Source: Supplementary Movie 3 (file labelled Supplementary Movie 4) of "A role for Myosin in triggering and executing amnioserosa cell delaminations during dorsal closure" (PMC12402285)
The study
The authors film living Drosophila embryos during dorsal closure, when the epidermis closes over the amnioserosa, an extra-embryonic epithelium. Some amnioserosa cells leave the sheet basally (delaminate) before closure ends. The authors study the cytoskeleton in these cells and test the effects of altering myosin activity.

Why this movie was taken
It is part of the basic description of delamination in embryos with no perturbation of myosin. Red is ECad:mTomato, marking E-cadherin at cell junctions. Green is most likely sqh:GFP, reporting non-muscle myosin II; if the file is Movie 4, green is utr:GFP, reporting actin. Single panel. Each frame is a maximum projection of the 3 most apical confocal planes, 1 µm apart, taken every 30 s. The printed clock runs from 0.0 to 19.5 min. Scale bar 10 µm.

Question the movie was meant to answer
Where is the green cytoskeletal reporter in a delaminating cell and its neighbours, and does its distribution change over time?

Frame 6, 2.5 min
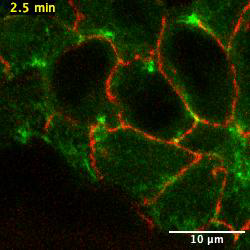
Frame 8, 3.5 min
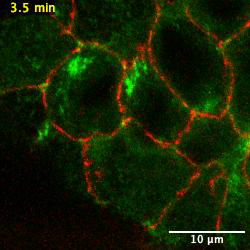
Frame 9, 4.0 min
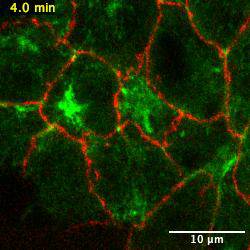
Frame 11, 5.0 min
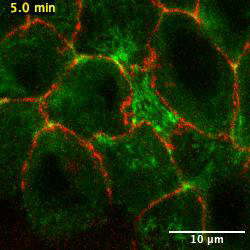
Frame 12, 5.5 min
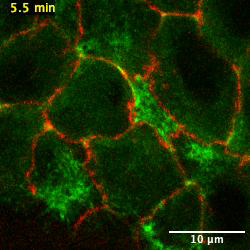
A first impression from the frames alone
The brighter network hardly shrinks its cell, while the more diffuse one takes a quarter of the apex in 30 s. At 4.0 min the formerly narrow cell holds a compact, star-shaped reporter mass with an empty region beside it, and it shortens only slightly. In the same 30 s the delaminating cell, with a looser mesh reaching its borders, falls from about 69 to 51 µm². Reporter density alone therefore does not predict area loss here. I infer that linkage matters: a mesh attached along much of the junction may transmit force, while an isolated aster may mostly contract on itself. Attachment to junctions is known to matter in pulsed constriction elsewhere. A stiffer or less yielding surround of the formerly narrow cell is an alternative. This could be an early difference between a normal pulse and a committed cell.

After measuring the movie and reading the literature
Neighbour's bright myosin star also shrinks its cell
In one fly embryo, a cell leaving the sheet and one neighbour both shrank in the same 30 seconds as myosin gathered in each; the neighbour then re-expanded, while the leaving cell kept its myosin and kept shrinking.

This is one event in one myosin movie: a delaminating cell D and its left neighbour N (Movie 3, sqh:GFP, by match to Fig. 1C). Attachment of the network to junctions cannot be seen or tested here, so the mechanism offered by the first reader is untested.

The two patterns are real. At 4.0 min N holds a compact star and D a mesh reaching its borders; signal above 60 contacts a third of N's perimeter and 78% of D's.

The claim that N hardly shrinks fails. While D falls from 69 to 51 µm², N falls from 105 to 89: 25% against 15%, but 17.5 against 16 µm², with perimeters down 5% and 6%. N's is the second largest fall of 33 frame-pairs scored automatically, and neither of two other neighbours shrank in that step. Nor is N simply brighter: peak and total are higher, mean density is lower. It remains true that D lost the larger fraction with the lower peak.

The cells part company afterwards. N's signal halves in 90 s and its apex recovers to about 97 µm²; N re-expands after all four area falls seen in the movie. D's density keeps rising while it shrinks to 25-29 µm². I read this as reversible pulses beside a stabilised one. That persistence is the cause is inference.

Some evidence goes the other way. N's later pulse (frames 23-26) took more area, 138 to 77 µm², with a lower peak and more perimeter contact than the star. Within N, contact at the end of a step goes with loss (rho -0.37), although peak intensity does so more strongly (-0.52). Across the 33 pairs contact does not predict loss and peak does only weakly (-0.39, or -0.34 and p 0.06 without the star step). Contact may therefore contribute, but constriction also raises coverage by itself. Conversely, N lost about a quarter of its area in frames 34-36 with at most 10% coverage.

Before frame 9 the apical cortex was probably partly outside the projected planes, so coverage there is unreliable. Published sections show that the star is apical. Supplementary Figs S3 and S4 could not be opened.

The paper already states that delamination begins with stabilisation of a medial myosin pulse. Persistence separating ratcheted from unratcheted pulses is known in the ventral furrow (PMC4445457). What is left is a numerical comparison of one pair.

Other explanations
1. Contact/coverage sets area loss (first reader): about 20% as a contributor, untested causally. For: D vs N contact in frame 9; N's frames 23-26; within N (32 steps) end-of-step contact rho -0.37 p 0.04, coverage -0.48 p 0.005. Against: peak does as well or better (p99 -0.52 p 0.002); over 33 pairs contact gives -0.12 p 0.52 and p99 -0.39 p 0.02, or -0.34 p 0.06 without the star step. D lost 14% with 19% coverage and 33% contact; N lost about a quarter in frames 34-36 with coverage <=0.10. All uncorrected and serially dependent; constriction itself raises density and coverage.
2. Neighbour coupling / a stiffer surround of N: about 30% as a contributor, not exclusive. After centring on the pair, ground passes from D to N only, 3-5 um2 per step. PMC4656187 finds little neighbour effect on whole-cell area rate.
3. Focus/projection: partly real. Green mean rises 32 -> 45 in frames 7-9; D's centre reads 8-9 vs 5-7 outside the embryo in frames 4-7. Onset, coverage and the 'empty region' before frame 9 are unreliable; the two other neighbours did not shrink.
4. Display saturation: minor, 42 pixels.

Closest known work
PMC12402285 (source, opened in part): nearest; same cells, stabilised medial pulse at onset. It does not compare D with N.
PMC4445457 (opened passages): ventral furrow pulses are ratcheted, unratcheted or unconstricting; ratcheting goes with myosin persistence; unconstricting pulses are enriched in low amplitude, an alternative to uncoupling. N resembles unratcheted and D ratcheted; different tissue, no delamination.
PMC4656187 (opened passages): amnioserosa area strain follows the cell's own medial myosin, roughly linearly; no delaminating case.
PMC10081768 (opened passages): C. elegans zyxin and the clutch linking networks to junctions; slippage is not shown here.
PMC7043108 (opened passages): review of pulses and ratchets.
PMC6291457, PMC3174941, PMC3997421: search openings only.
Left as new: only the side-by-side numbers for one pair.

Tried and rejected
Unseeded watershed fragmented D from frame 9 on; hand polygons and seeded watershed replaced it. The automatic 33-pair test is weak: of 9 bright, low-contact steps 5 lost area (two by only 4-5%) and 4 gained or held, and most of the 9 are D itself. Start-of-step contact even goes with expansion (rho 0.38, p 0.03). Total reporter gave no relation (-0.09; within N -0.27, p 0.14). In N, step-average values are significant only for p99 (-0.36, p 0.045). Methods disagree on single steps: N frames 9-10 +10% vs +4% by hand; frames 23-24 -24% vs -16%. A subapical star was rejected from Fig. 1C/D.

